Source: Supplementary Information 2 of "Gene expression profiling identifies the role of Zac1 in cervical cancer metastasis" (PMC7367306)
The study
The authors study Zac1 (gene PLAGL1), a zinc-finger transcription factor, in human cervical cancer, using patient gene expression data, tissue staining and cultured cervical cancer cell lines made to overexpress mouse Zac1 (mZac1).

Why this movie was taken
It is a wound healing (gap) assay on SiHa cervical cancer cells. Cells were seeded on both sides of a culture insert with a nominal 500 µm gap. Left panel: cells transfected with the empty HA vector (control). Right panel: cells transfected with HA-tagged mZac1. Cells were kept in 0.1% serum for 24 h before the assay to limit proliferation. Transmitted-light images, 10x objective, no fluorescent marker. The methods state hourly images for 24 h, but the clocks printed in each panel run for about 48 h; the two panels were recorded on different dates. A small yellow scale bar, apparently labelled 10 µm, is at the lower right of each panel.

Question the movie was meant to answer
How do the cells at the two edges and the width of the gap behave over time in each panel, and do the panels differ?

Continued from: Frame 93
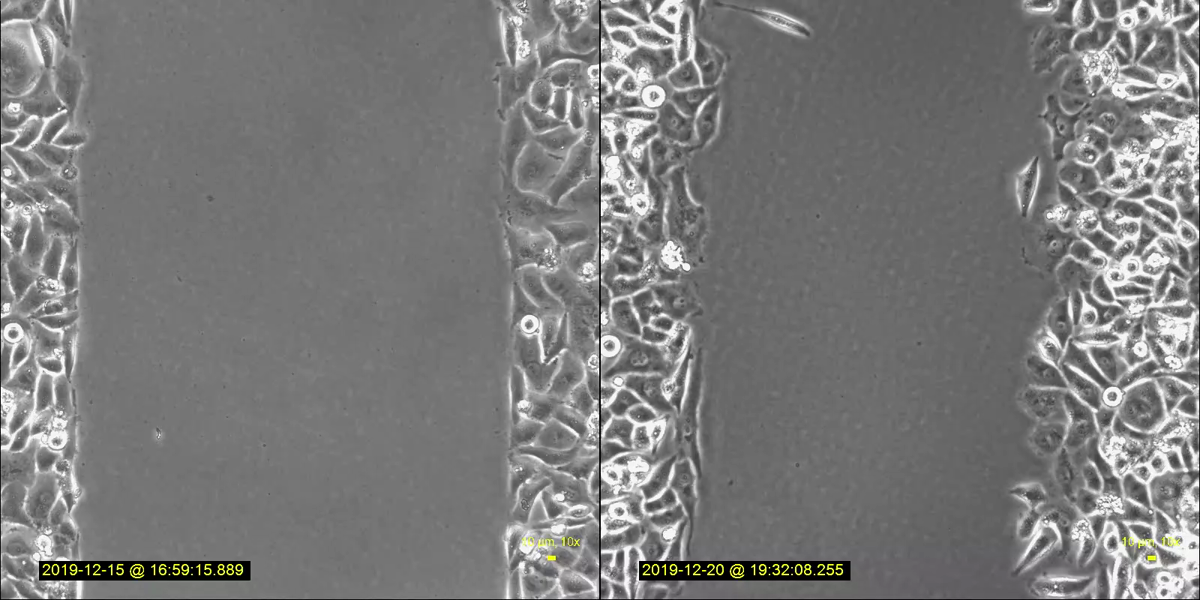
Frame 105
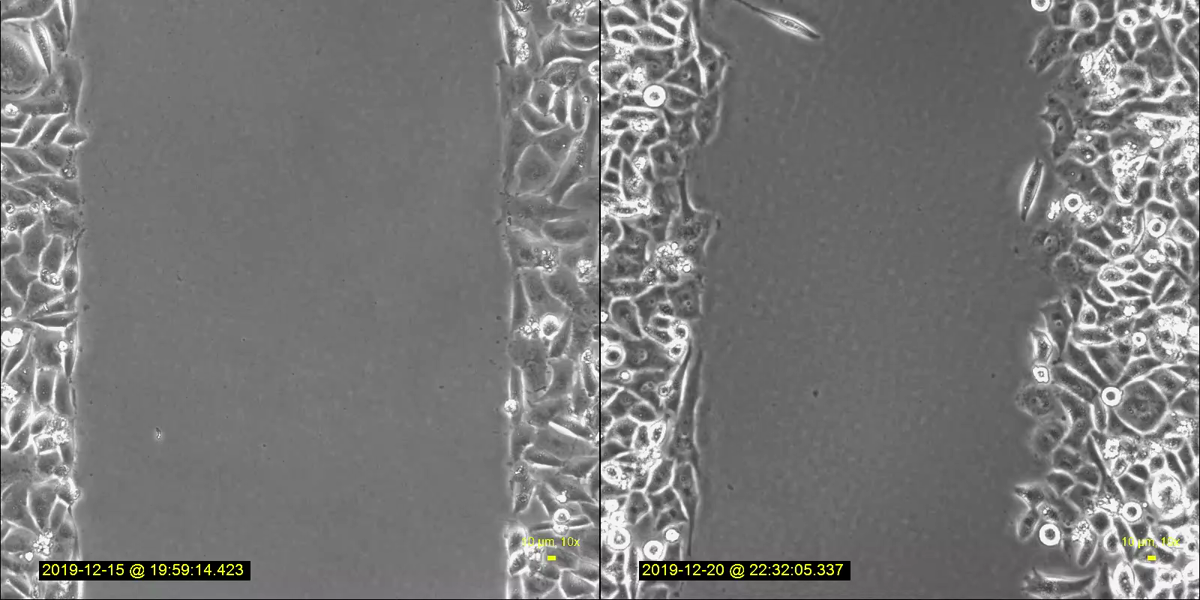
Division and cell loss keep remodelling the mZac1 edge without carrying it forward. On the lower right-hand border, a flat, elongated cell becomes two rounded bodies within an hour, and both flatten again within the next. This sequence fits mitosis with quick re-adhesion, but the daughters settle about where the mother stood. Just above, a spread front cell contracts into a small, irregular bright body surrounded by specks and stays compact for at least an hour. This suggests failed adhesion or death, though mitosis is not excluded; either way, a potential leader is lost.

The blebbing cell on the left-hand border is now a cluster of granular fragments, which strengthens the apoptosis reading. The smooth sphere higher on that border has not divided over three more hours, so delayed or arrested mitosis, or detachment, gains weight.

In the control, the remaining persistent sphere breaks up into an irregular, granular cluster, favouring death. The detached mZac1 spindle becomes blunter without travelling. Twenty-six hours in, neither gap has measurably narrowed over this interval.

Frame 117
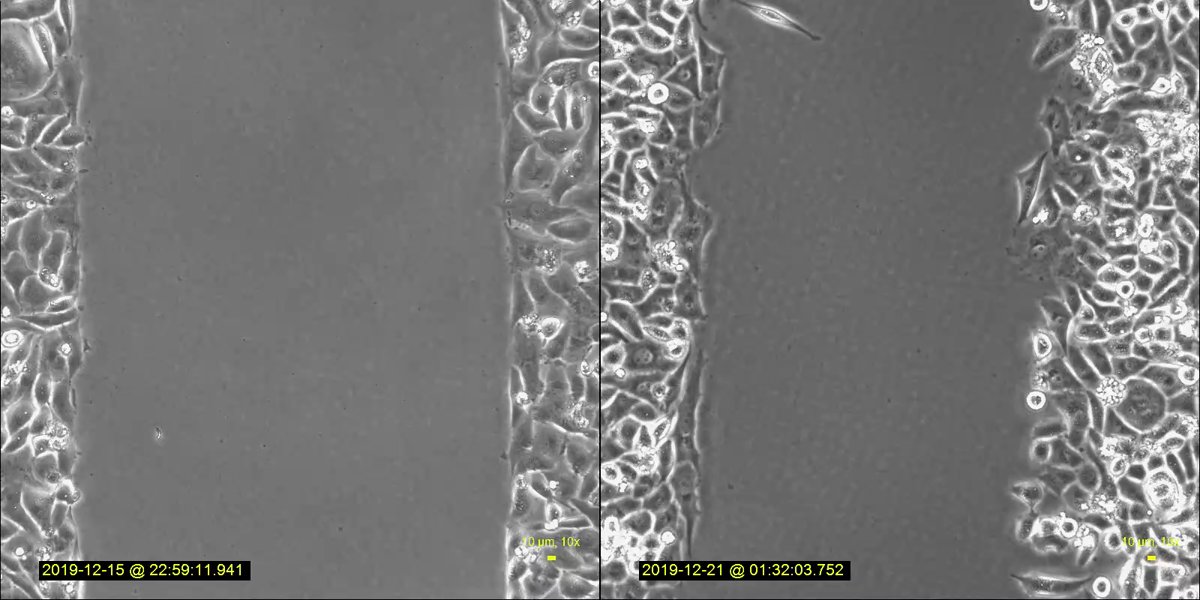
The mZac1 sheet is still turning over at its edge rather than advancing. On the lower right-hand border, a sphere becomes a touching pair within an hour. The pair stays round for about two hours and is flattening by the end, as expected after mitosis. A spread cell higher on that border becomes two smaller bodies that flatten side by side, probably another division.

Death runs alongside. The irregular body left by the contracted front cell is now granular, so failed mitosis looks less likely and death more so. Beside a very large flat cell, a smooth sphere holds for at least two hours, then erupts into bright blebs, suggesting apoptosis and showing that rounding alone does not predict division. Another spread front cell rounds up in the last hour, its fate open.

The detached mZac1 spindle broadens into a triangle and now appears to touch the border cells, so it can still respread, but it gains little ground. Control cells change shape within their sheet while their edges hold. Twenty-nine hours in, neither gap has measurably narrowed over this interval.

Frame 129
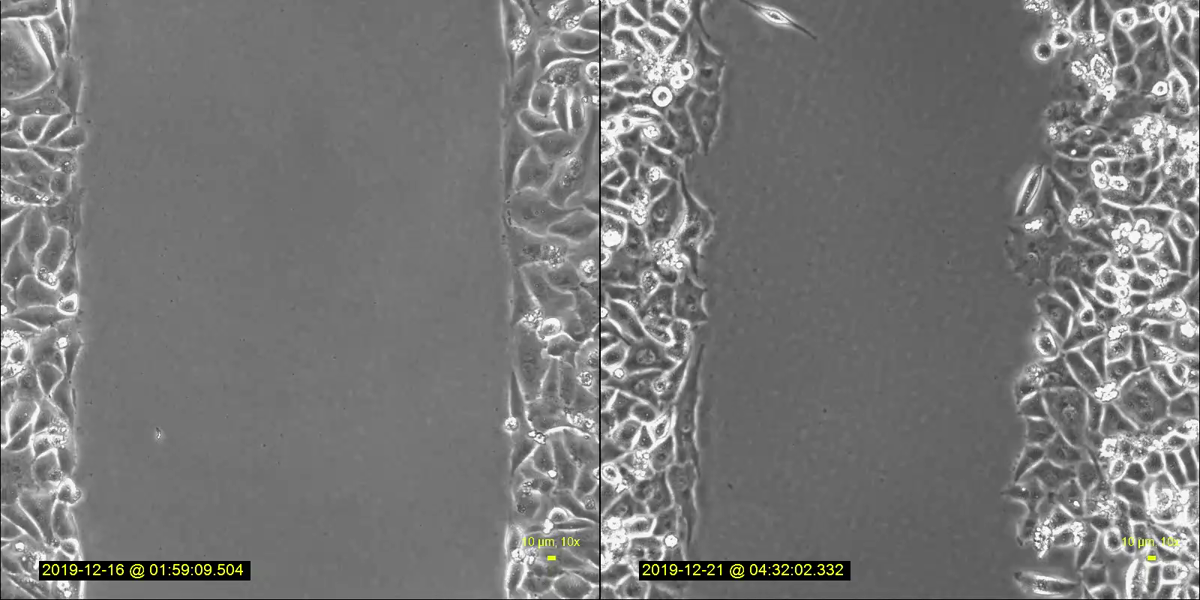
Death removes another potential leader from the mZac1 edge while division continues beside it. On the upper right-hand border, a spread front cell, still flat for the first hour, collapses within the next into a bright cluster of blebs, then fades to a granular remnant. This again suggests apoptosis. Higher up, a flat cell rounds into a sphere within an hour and becomes a touching pair in the next, as in mitosis, though neither daughter has respread.

The sphere left open on the lower border flattens within an hour, so mitotic exit or temporary rounding fits better than death. The blebbing cell beside the very large flat cell remains a granular cluster.

The detached triangular cell briefly extends its lamella, then retracts it and shortens to a bright spindle, so touching the border did not stabilise its protrusion. On the left-hand border, the undivided sphere persists, with new granular clusters beside it.

Control edges still hold. Thirty-two hours in, neither gap has measurably narrowed over this interval.

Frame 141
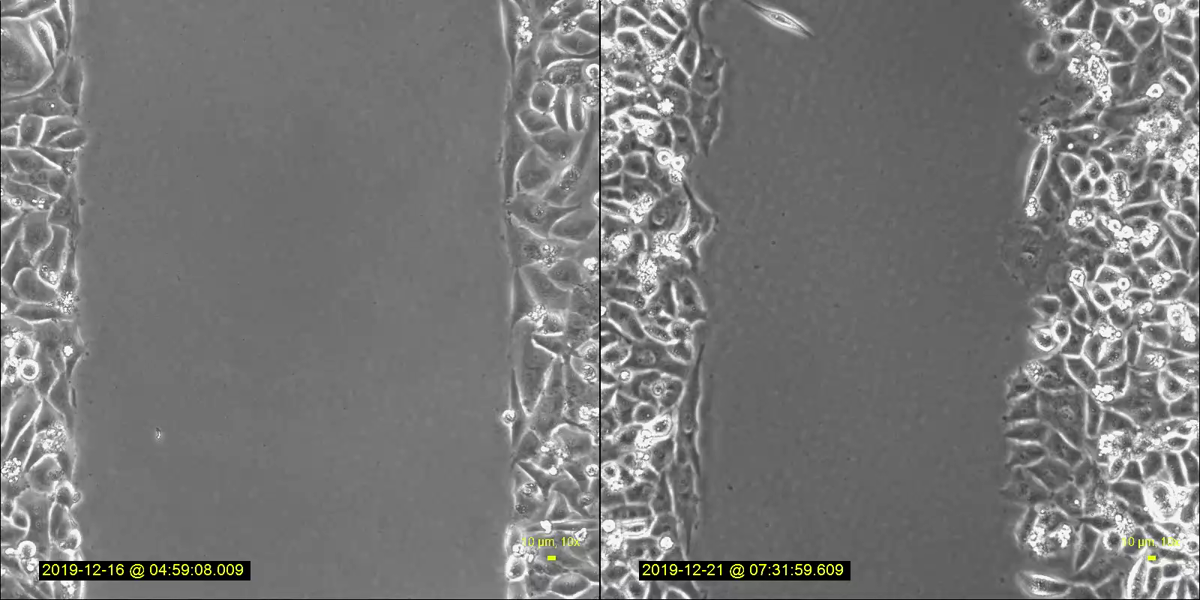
The mZac1 sheet now regains a little ground, with spreading cells on the right-hand border pushing out faster than turnover removes them. One broad upper cell extends its ruffled lamella steadily into the gap, and the lower border also reaches slightly further. These small, local gains suggest stronger protrusion and adhesion there, not collective advance.

Division contributes spread area. At the mid-right border, a sphere becomes a touching pair within the next hour, and by the end one daughter fans toward the gap. Its round neighbour turns pear-shaped without clearly dividing, so its rounding was reversible. Inside the sheet, a new pair joins another, and all four cells flatten into a packed cobblestone.

Meanwhile, a flat cell beside the very large flat cell contracts into a granular body, probably dying. The undivided sphere on the left-hand border is replaced by granules in the last hour, favouring death after prolonged rounding. The spindle still does not travel.

Control borders hold at thirty-five hours, and the gap is essentially unchanged.

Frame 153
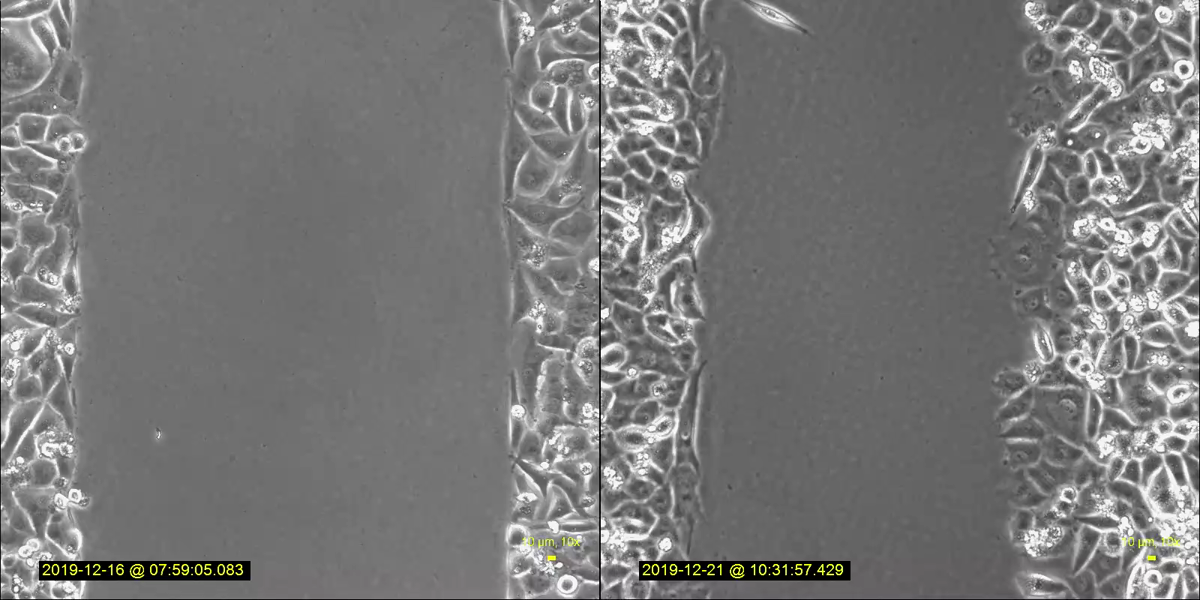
The mZac1 edge extends its recent gain slowly, as spreading in some cells is partly offset by narrowing in others. On the right-hand border, the broad cell keeps its ruffled lamella, and the daughter that fanned toward the gap is now thin and flat with a visible nucleus, probably through renewed adhesion. Its rounded neighbour instead becomes a bright spindle lying along the border. Higher up, a second cell broadens a ruffled margin while one behind it narrows into a slender spindle.

Division continues in both sheets. Just behind the lower mZac1 border, a flat cell becomes a sphere within an hour and a touching pair within the next, still rounded at the end. On the upper left control border, a flat cell rounds and then becomes a pair, also as expected for mitosis.

The separate mZac1 spindle at the top of the gap stays put. Thirty-eight hours in, the mZac1 gap has lost about another 2% of its starting width over this interval, all of it at the right-hand border, while the control edges hold. This is local spreading of thin edge cells, not the sheet moving forward together.

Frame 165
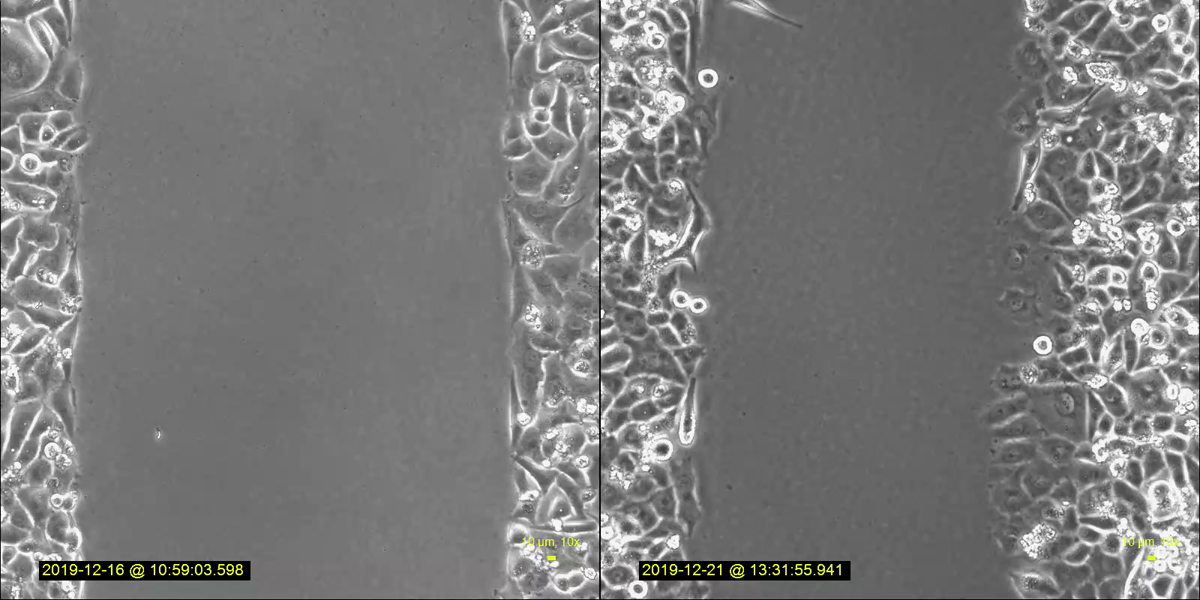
Several mZac1 edge cells are giving up spread area to divide or round up, so turnover again cancels local protrusion. Midway down the left-hand border, a flat cell rounds into a sphere by the second hour and is a pair by the third, a typical mitotic sequence. Higher up, a flat cell rounds within the last hour, and the long cell on the lower border contracts into a bright teardrop; their fates are open. On the right, the spindle left beside the fan-shaped daughter shortens to an oval and then a sphere, probably entering mitosis or detaching. The fan-shaped daughter itself still extends its lamella slightly, while the broad cell above no longer gains.

Earlier mitoses resolve quickly: the pairs behind the lower mZac1 border and on the upper left control border flatten, and control daughters nudge their edge only locally. Two control cells on the upper right also round up within an hour and lose their spheres in the next, fitting continued division. At forty-one hours, neither gap has measurably narrowed over this interval.

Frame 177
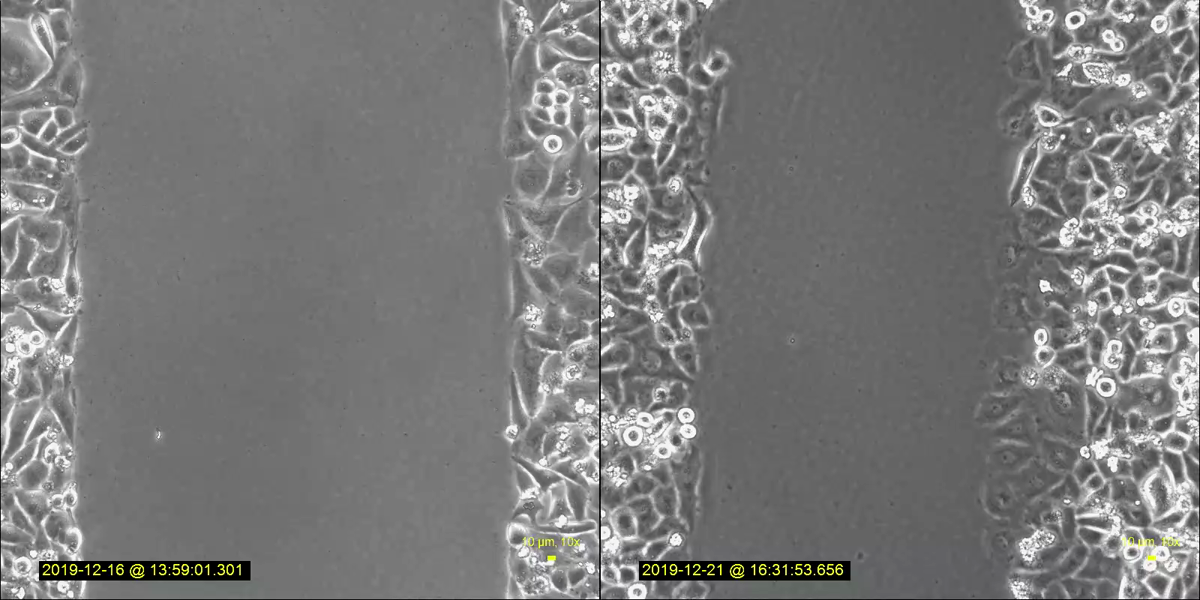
The open-fate mZac1 cells now mostly resolve as divisions. On the lower left-hand border, the bright teardrop becomes a sphere within an hour and a touching pair by the third, so its contraction was mitotic rounding. The sphere higher on that border becomes two lobes within an hour and begins to flatten, while the pair midway down has respread. Opposite them, the sphere beside the fan-shaped daughter becomes a pair after about two hours, making the detachment I considered unlikely.

On the upper right-hand border, an angular cell contracts into a bright oval, its fate open. Thin lamellae along the right-hand border creep outward, and the mZac1 gap loses between 1 and 2% of its starting width, with no collective advance. The separate spindle at the top of the gap reverses: its tip draws back and leaves the field within two hours, much faster than it came in, perhaps because its front adhesions failed.

Control cells also keep dividing: a compact foursome forms behind the upper right border, with a new sphere beside it. The control edges hold at forty-four hours. Daughters mainly refill or pack existing territory.

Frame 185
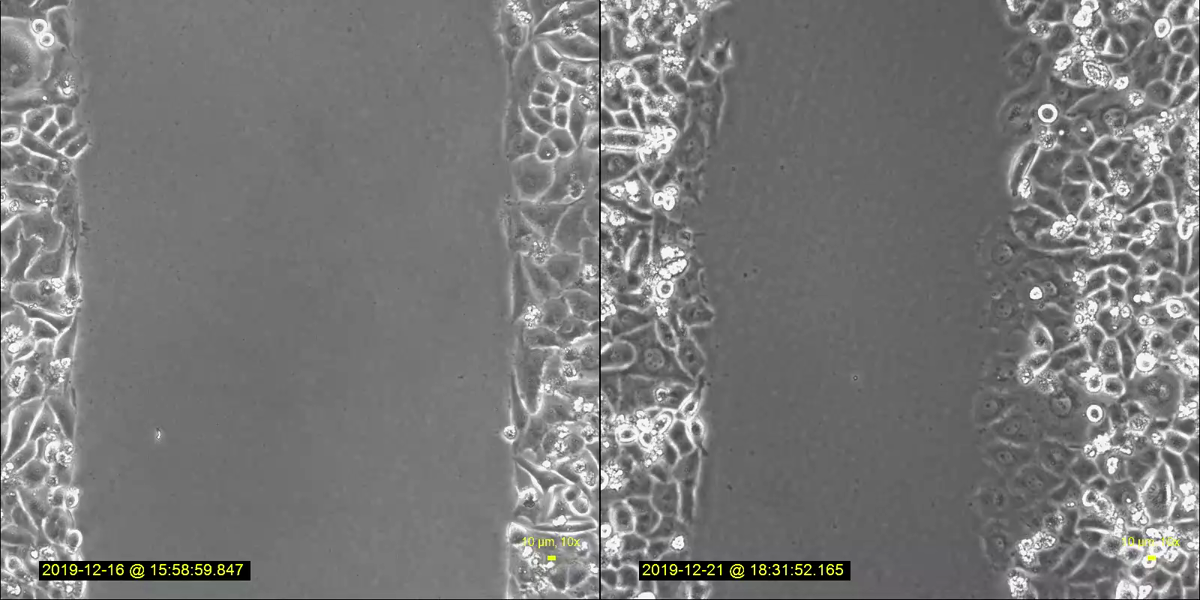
Turnover still dominates the edges, and now visibly in both sheets. Midway down the left-hand mZac1 border, the bright, curved cell lying along the edge disappears within an hour as a large cluster of blebs appears just behind it, then condenses into compact granular bodies. The edge cell itself may have contracted and died by apoptosis, though debris already sat there and the link is not traced. Flat neighbours still line the gap there, so the border does not collapse. On the upper left control border, a flat edge cell likewise becomes a blebbed, granular cluster within an hour, so this kind of death is not confined to the mZac1 cells.

Mitoses finish in place: the mZac1 pair on the lower left-hand border stays round for an hour, then elongates and flattens, and the pair beside the fan-shaped daughter is respreading. The bright oval on the upper right-hand border is now a sphere, probably in mitosis, but undivided after at least an hour.

In the control, a looped cell within the upper left sheet shortens, then becomes a round pair, suggesting division. Control edges hold. At forty-six hours both gaps remain open; mZac1 cells show more edge spreading, but differing density still prevents attributing this to mZac1 alone.

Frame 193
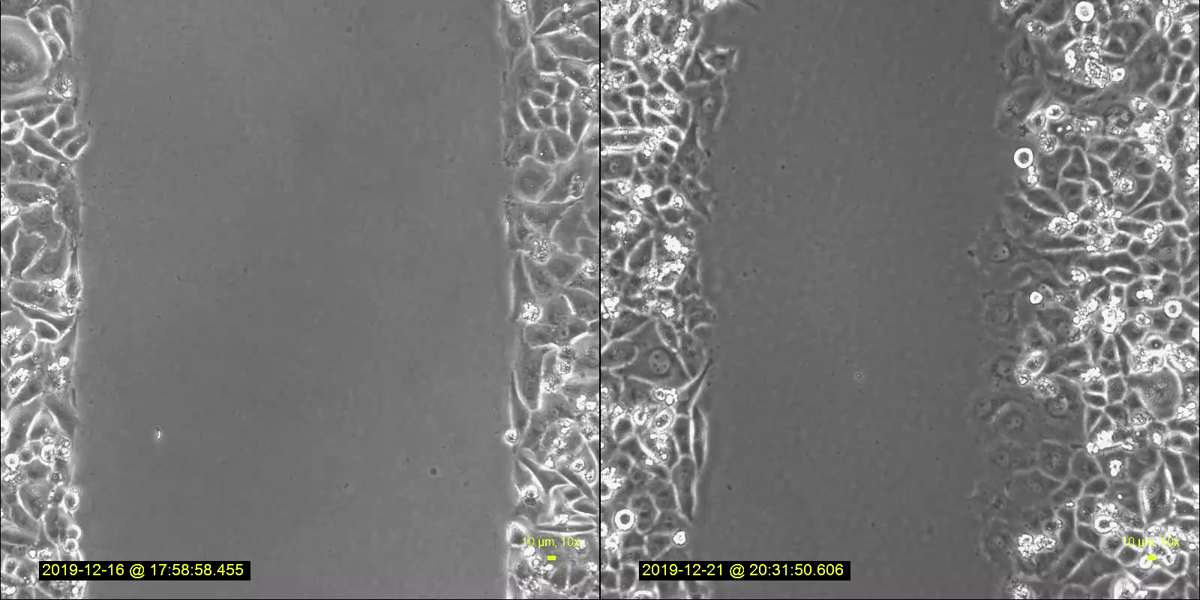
At forty-eight hours, the mZac1 edge is still replacing cells while thin lamellae hold its ground. The sphere on the upper right-hand border becomes a pair within an hour and starts flattening in the next, confirming probable mitosis. Just below, the slender edge cell shortens, then rounds into a sphere, probably entering mitosis but undivided. This is the spindle that stood detached for most of the first day: it hardly moved, and spreading neighbours came up to it and took it into the border. Midway down, a flat border cell pushes its ruffled lamella slightly outward while its nucleus barely moves, so this is spreading more than body migration.

The control pair at the upper left loses its round form, fitting respreading after division, and both control edges hold.

The mZac1 gap, initially about nine-tenths of the control width, is now roughly two-thirds, while the control has barely closed. Slow spreading and migration, aided by space-filling division, probably produced this. The mZac1 cells therefore closed more here, but neither gap sealed, and density and preparation differences leave causation open.

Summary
Removing the insert frees one side of each SiHa sheet, so border cells can protrude, adhere to bare substrate and crawl while neighbours follow or hold them back. The mZac1 cells responded within 1–2 h on both borders, spreading ruffled fronts, probably actin-driven lamellipodia, and the gap lost 8–9% of its width in those two hours, the fastest closure of the movie. Control cells ruffled by about 4 h but stayed in line. The mZac1 left-hand border stopped advancing by about 10 h, and the right-hand one crept, then nearly stalled until about 28 h. Rounded cells that became pairs and respread showed division in both sheets despite low serum, and rounded or flat cells that blebbed and fragmented showed probable apoptosis, more often seen at mZac1 edges but present in the control too. From about 32 h, broad, thin cells pushed the right-hand mZac1 border out again. At 48 h that gap was 70–75% of its own starting width, while the control gap stayed within several percent of its start. Migration, spreading and space-filling by daughters probably all contributed.

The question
The mZac1 gap closed by 25–30% and the control gap barely changed; neither sealed. The control edges stayed nearly straight, whereas the right-hand mZac1 border became ragged and advanced. Both mZac1 borders moved out: the left seems to end where it began only because the field drifts in the first hour, and with drift removed it supplied about a quarter of the closure, all early. The frames at 0, 2, 10, 32 and 48 h show this best. The movie answers the descriptive question clearly for these two fields. It only partly tests mZac1's effect: the recordings are separate, the mZac1 cells began denser and their gap narrower, expression is not visible, and division continued.

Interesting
1. mZac1 advance was unequal and came in two phases: an early burst from both borders, then late spreading on the right only. The burst may be a prompt response to the free edge, and the late phase may depend on local density, daughters or adhesion, since a purely cell-intrinsic effect should persist on both borders. I am confident of the timing and asymmetry, not the cause. Replicate fields with matched density, blocked division, a co-expressed fluorescent marker and single-cell tracking would test it.

2. Some cells stayed round for hours and then blebbed instead of dividing: mZac1 cells after about 6 h (16–22 h and 22–28 h) and about 12 h (22–34 h), but also a control cell after about 11 h (12–23 h). Other cells rounded and divided within 1–3 h. In drug-arrested cancer lines, a long mitosis can end in death or in exit without division (PMC3006339). Zac1 causes arrest and apoptosis in some cells, such as chick retinal progenitors (PMC4991769), but the control cell shows that mZac1 is not needed here. Confidence in the sequence is high, in mitotic arrest low; histone and caspase reporters, counted in both conditions, would test it.

3. Two lone mZac1 cells behaved oppositely. The detached spindle near the right-hand border changed shape without travelling, and the spreading border absorbed it before it rounded at 48 h. Another spindle crawled in from above the field, its tip crossing nearly a fifth of the gap width between about 4 and 13 h, then withdrew from view between 41 and 43 h. Lacking visible neighbours therefore neither ensures nor prevents crawling; stable adhesion or polarity may decide. Its rear was often out of view, so its attachment is unknown. Tracking sparse cells, traction microscopy and cadherin blocking would test it.

